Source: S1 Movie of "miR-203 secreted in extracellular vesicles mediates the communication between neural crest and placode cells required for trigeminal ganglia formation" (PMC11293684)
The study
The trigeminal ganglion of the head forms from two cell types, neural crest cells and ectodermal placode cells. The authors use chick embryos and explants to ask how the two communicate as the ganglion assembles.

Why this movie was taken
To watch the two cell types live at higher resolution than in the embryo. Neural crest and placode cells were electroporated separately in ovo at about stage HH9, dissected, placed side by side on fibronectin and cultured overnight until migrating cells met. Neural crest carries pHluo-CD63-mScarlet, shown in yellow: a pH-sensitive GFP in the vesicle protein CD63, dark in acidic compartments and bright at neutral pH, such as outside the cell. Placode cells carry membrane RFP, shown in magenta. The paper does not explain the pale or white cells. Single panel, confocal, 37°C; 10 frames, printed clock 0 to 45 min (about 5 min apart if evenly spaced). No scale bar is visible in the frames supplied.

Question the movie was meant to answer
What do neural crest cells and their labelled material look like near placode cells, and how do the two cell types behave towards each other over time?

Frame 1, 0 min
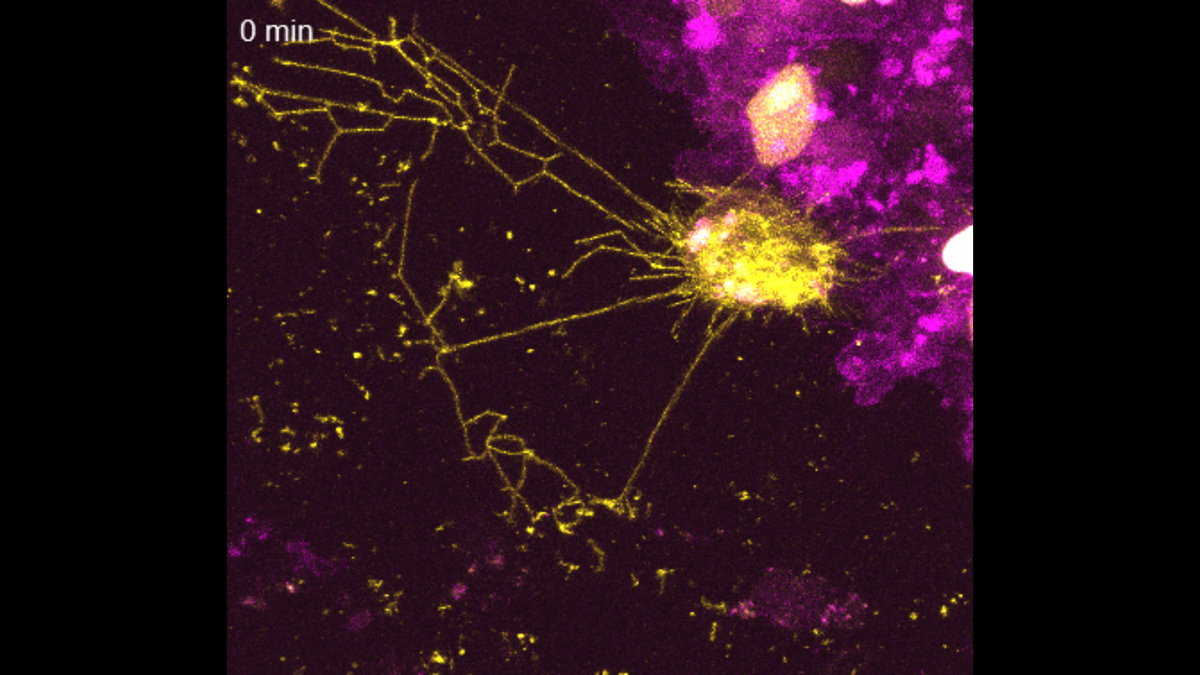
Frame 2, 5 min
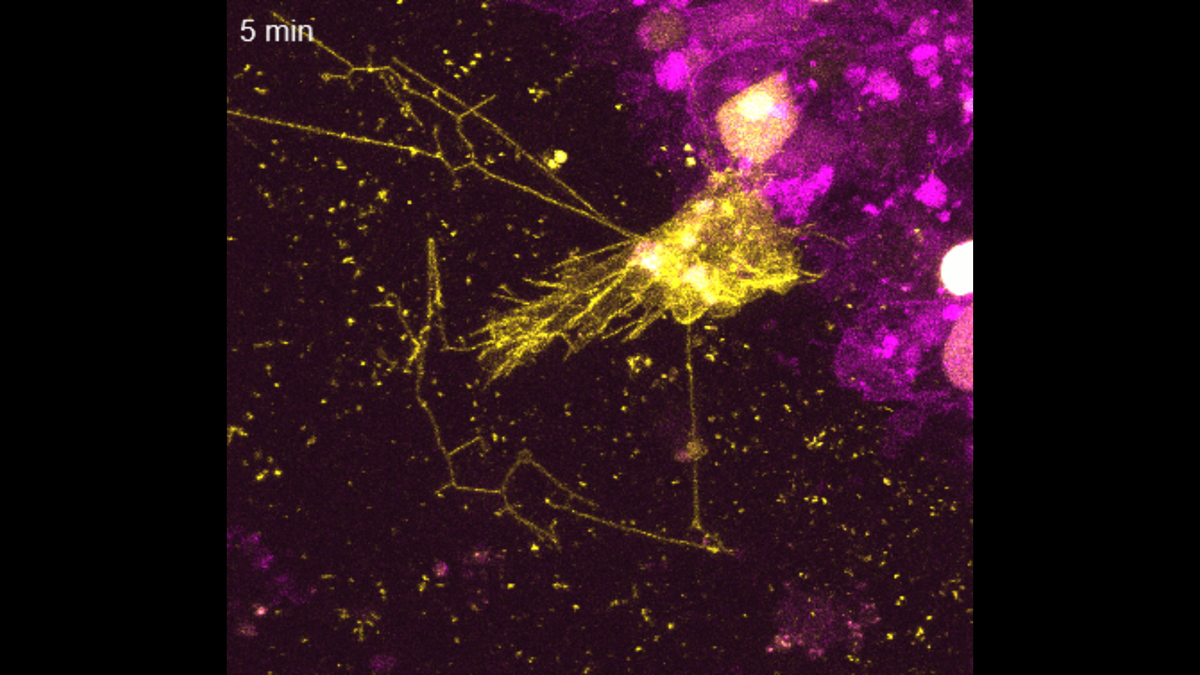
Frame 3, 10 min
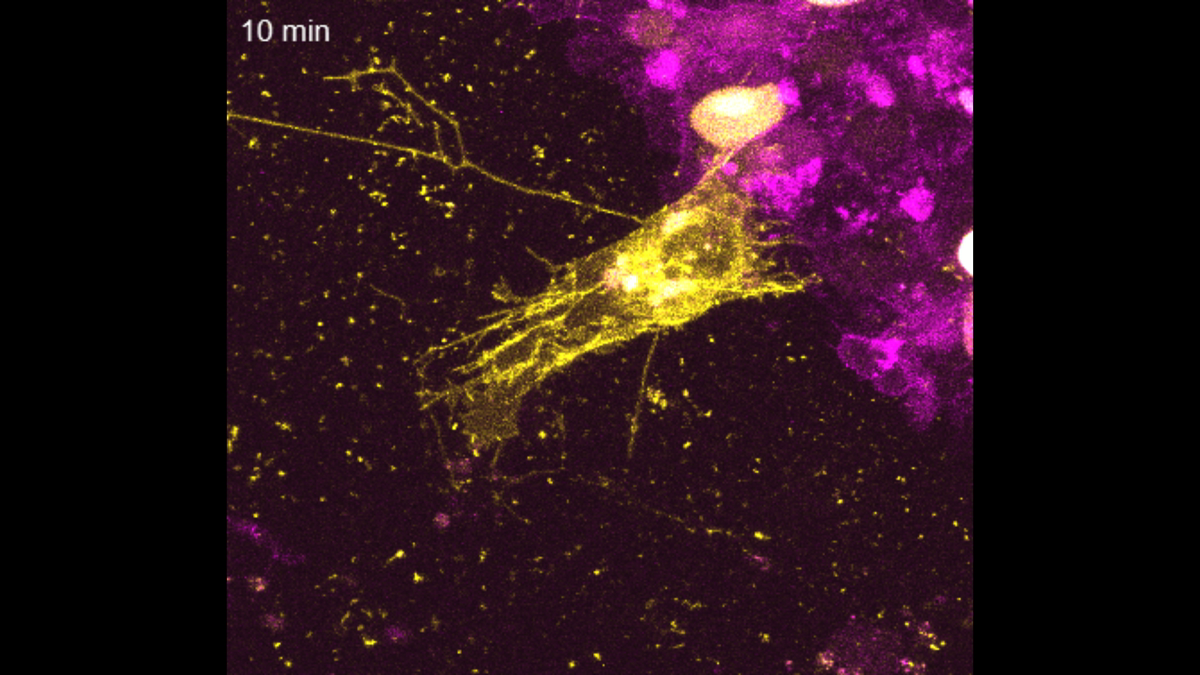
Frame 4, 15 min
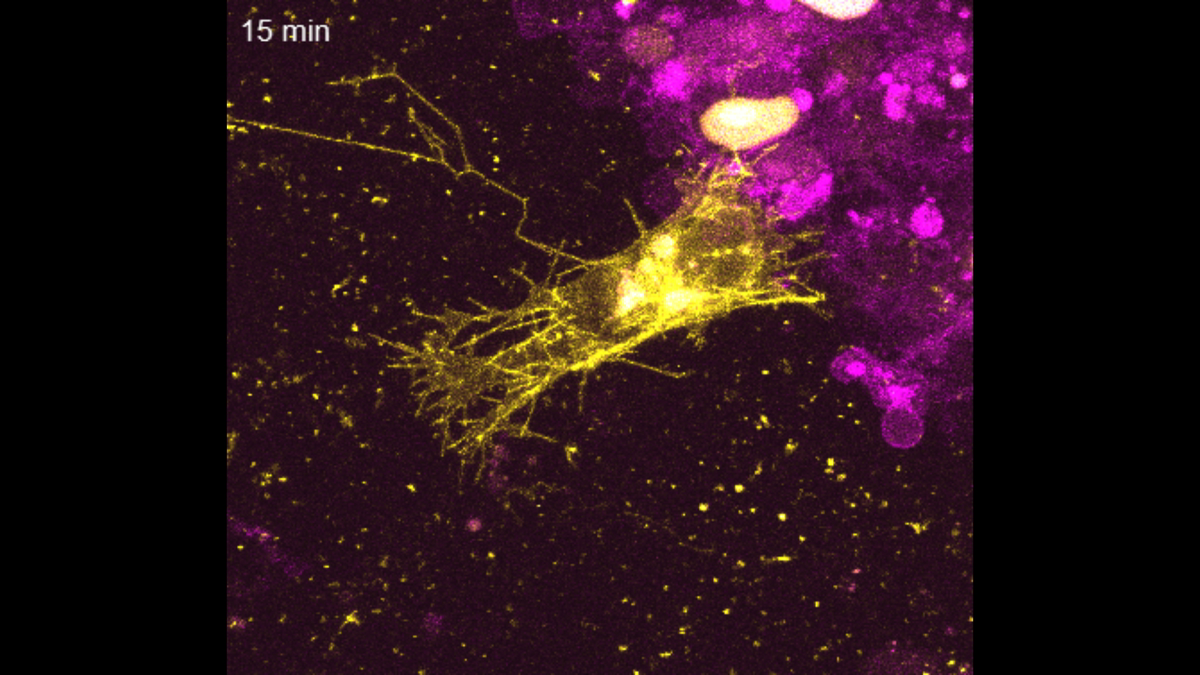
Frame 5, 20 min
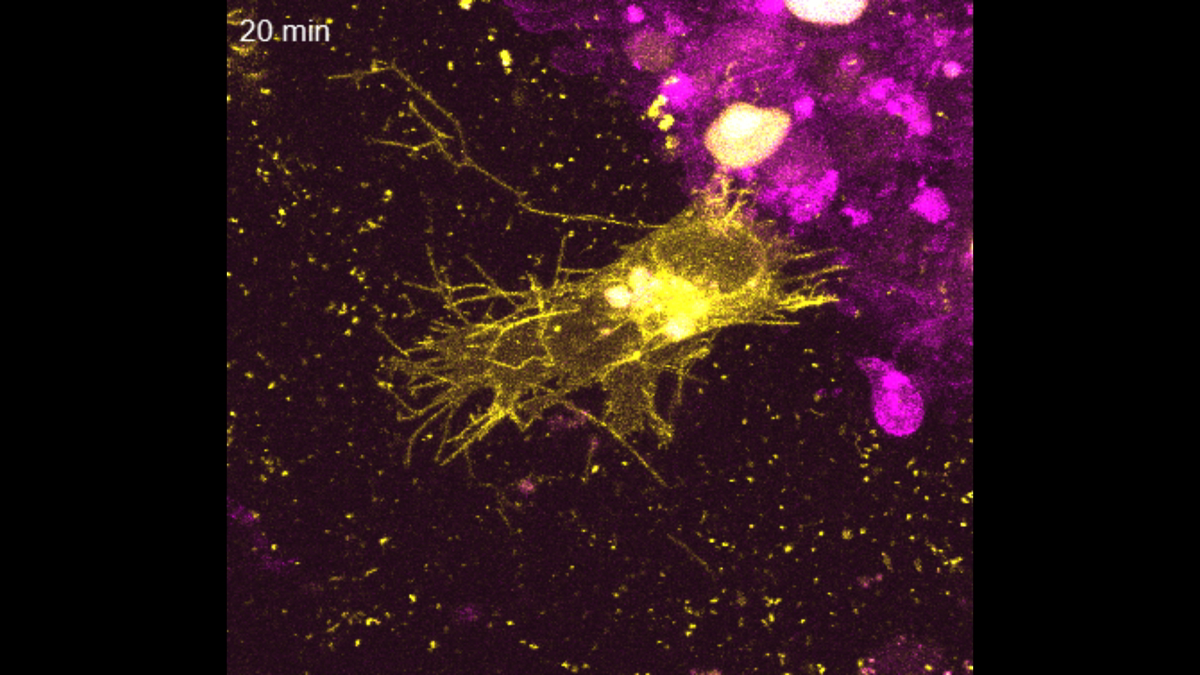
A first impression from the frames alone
The cell may be re-spreading after a collapse, with the fibre network outlining its earlier footprint. Seen: at 0 min the cell is rounded, and taut CD63-positive fibres radiate from it in several directions. A further strand runs across their far ends and joins them in an arc. Within 5 min the cell flattens, re-extends along one fibre's path and enlarges until about 30 min, after which its footprint stays roughly constant. Established: cells that round up or retract quickly leave radial retraction fibres and often spread back along them. Inference: the arc may be the remnant of a former lamella edge. The movie would then start just after a collapse (contact-induced, mitotic or handling-related), not after steady crawling toward the placode. This changes the reading of the outward spreading, which could be recovery of an old footprint and not repulsion by placode cells.

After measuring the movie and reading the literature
Rounded neural crest cell spreads away from placode
In one filmed cell, a neural crest cell that starts rounded beside placode tissue, with threads reaching about 50 µm out, triples its area in 30 minutes, first extending along one of its three thread directions, but it does not precisely refill any earlier outline and its earlier history was not filmed.

The decisive test, earlier frames, is not available, and the claim that the arc is an old outline failed its control. What remains is one event in one cell.

That event is real. A neural crest cell at the edge of a placode group starts rounded, tethered by long CD63-positive threads to bare fibronectin. Its area rises from about 394 to 1255 µm² by 30 min and levels off. The outline, however, does not stay put: by 45 min 67% of the starting footprint is vacated and the centroid has moved about 25 µm. A stage jump between the first two frames was measured and removed.

The threads are best read as retraction fibres. In S5 a crest cell is seen making similar branched fans at its retracting rear, which then break into puncta. An earlier, wider spread is therefore likely, but inferred; Methods mention 2 h of imaging, of which 45 min are shown.

Is an old footprint recovered? Only loosely. At 5 min the farthest tip points to 164 degrees and a fibre to 163, with a 4% chance of such a match to any of three fibres; at 10 and 15 min the match is no better than chance allows (46%, 18%). The upper-left fibre direction is never filled. The lower one is filled at 40-45 min, long after its fibre slid about 14 µm and let go. The loop is 52% filled at the end, and a loop turned by 20 degrees fits as well or better. Growth into the only large free space would look the same. Neither S3 nor S5 shows another such event (0 of 2).

The cause is open. Mitosis is unlikely: one nuclear shadow, no daughter. Contact inhibition suits the position and the departure, yet thin contacts with the pale cell at the placode edge persist to the end. A disturbance at the start of imaging cannot be excluded. Recovery and repulsion can both be true, so this one movie is not by itself evidence for repulsion.

The paper names possible retraction fibres and shows only the late, spread cell; S3 Fig shows fixed sections and adds nothing on this. The nearest opened paper, on the same cells and label, already describes retraction-fibre networks. Movement along CD63 deposits and fibre-guided re-spreading after mitosis are known elsewhere. This is a single example of known behaviour, useful as a caution on reading the movie.

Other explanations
Alternatives to the main reading:
1. Ordinary crawling with piecemeal edge retraction and no single collapse (about 20%). For: S5 cells lay fans while moving; the upper-left fan extends beyond any later footprint. Against: threefold area gain in 25-30 min.
2. Mitotic rounding and exit (about 5%). For: footprint memory is known there. Against: one large nuclear shadow, no furrow or daughter in 10 of 10 frames; no DNA label.
3. Arc laid by another cell, or artefact (about 5% as a full explanation; about 15% for the arc alone). Two fibres join arc to cell at 0 min; drift is corrected.
Triggers, compatible with the main reading and all untested:
4. Contact inhibition by placode (about 45%). For: position and departure of 25 µm. Against: contacts with the pale cell at the placode edge persist to 45 min; no collision is filmed; no isolated cell of this kind for comparison.
5. Disturbance at the start of imaging (about 15%). For: the large stage shift falls only between frames 1 and 2. Against: no matching retraction seen by eye in the placode group.
6. Spontaneous or unknown (about 40%).

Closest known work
Nearest: PMC9270958 (opened), chick cranial neural crest with CD63-pHluorin: branching retraction-fibre networks, migrasomes, exosome trails. Same cells and label. Left over here: one rounded cell re-spreading near its own fibres, not in the passages read.
PMC7190671 (opened): HT1080 cells with the same reporter family extend towards and migrate along deposits (186 cells); differs in cell and in not concerning rounding.
PMC7614879 (opened): retraction fibres guide re-spreading into the old footprint after mitosis; here no division is seen.
PMC10165398 (opened): interphase rounding on enzymatic de-adhesion leaves retraction fibres whose tips slip; resembles the sliding lower fibre.
PMC5988567, PMC5536867 (search abstracts only): contact inhibition in neural crest.

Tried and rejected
Uncorrected overlay: misleading because of the stage jump. First registration script failed. Arc as exact outline: rotation control does not support it. Fibre guidance beyond 5 min: direction test not significant at 10 or 15 min. Fixed lower fibre: slid and detached. Mitosis: no daughter or furrow. S5 compact cell: area falls from 17,578 to about 8,500-12,000 px with no re-spreading; threshold mixes body and lamella. S3 file runs through single channels and then the merge, so its order is not one series. S2 is a z-stack. Late rises in the ridge measure are the cell arriving, and its control also rises.

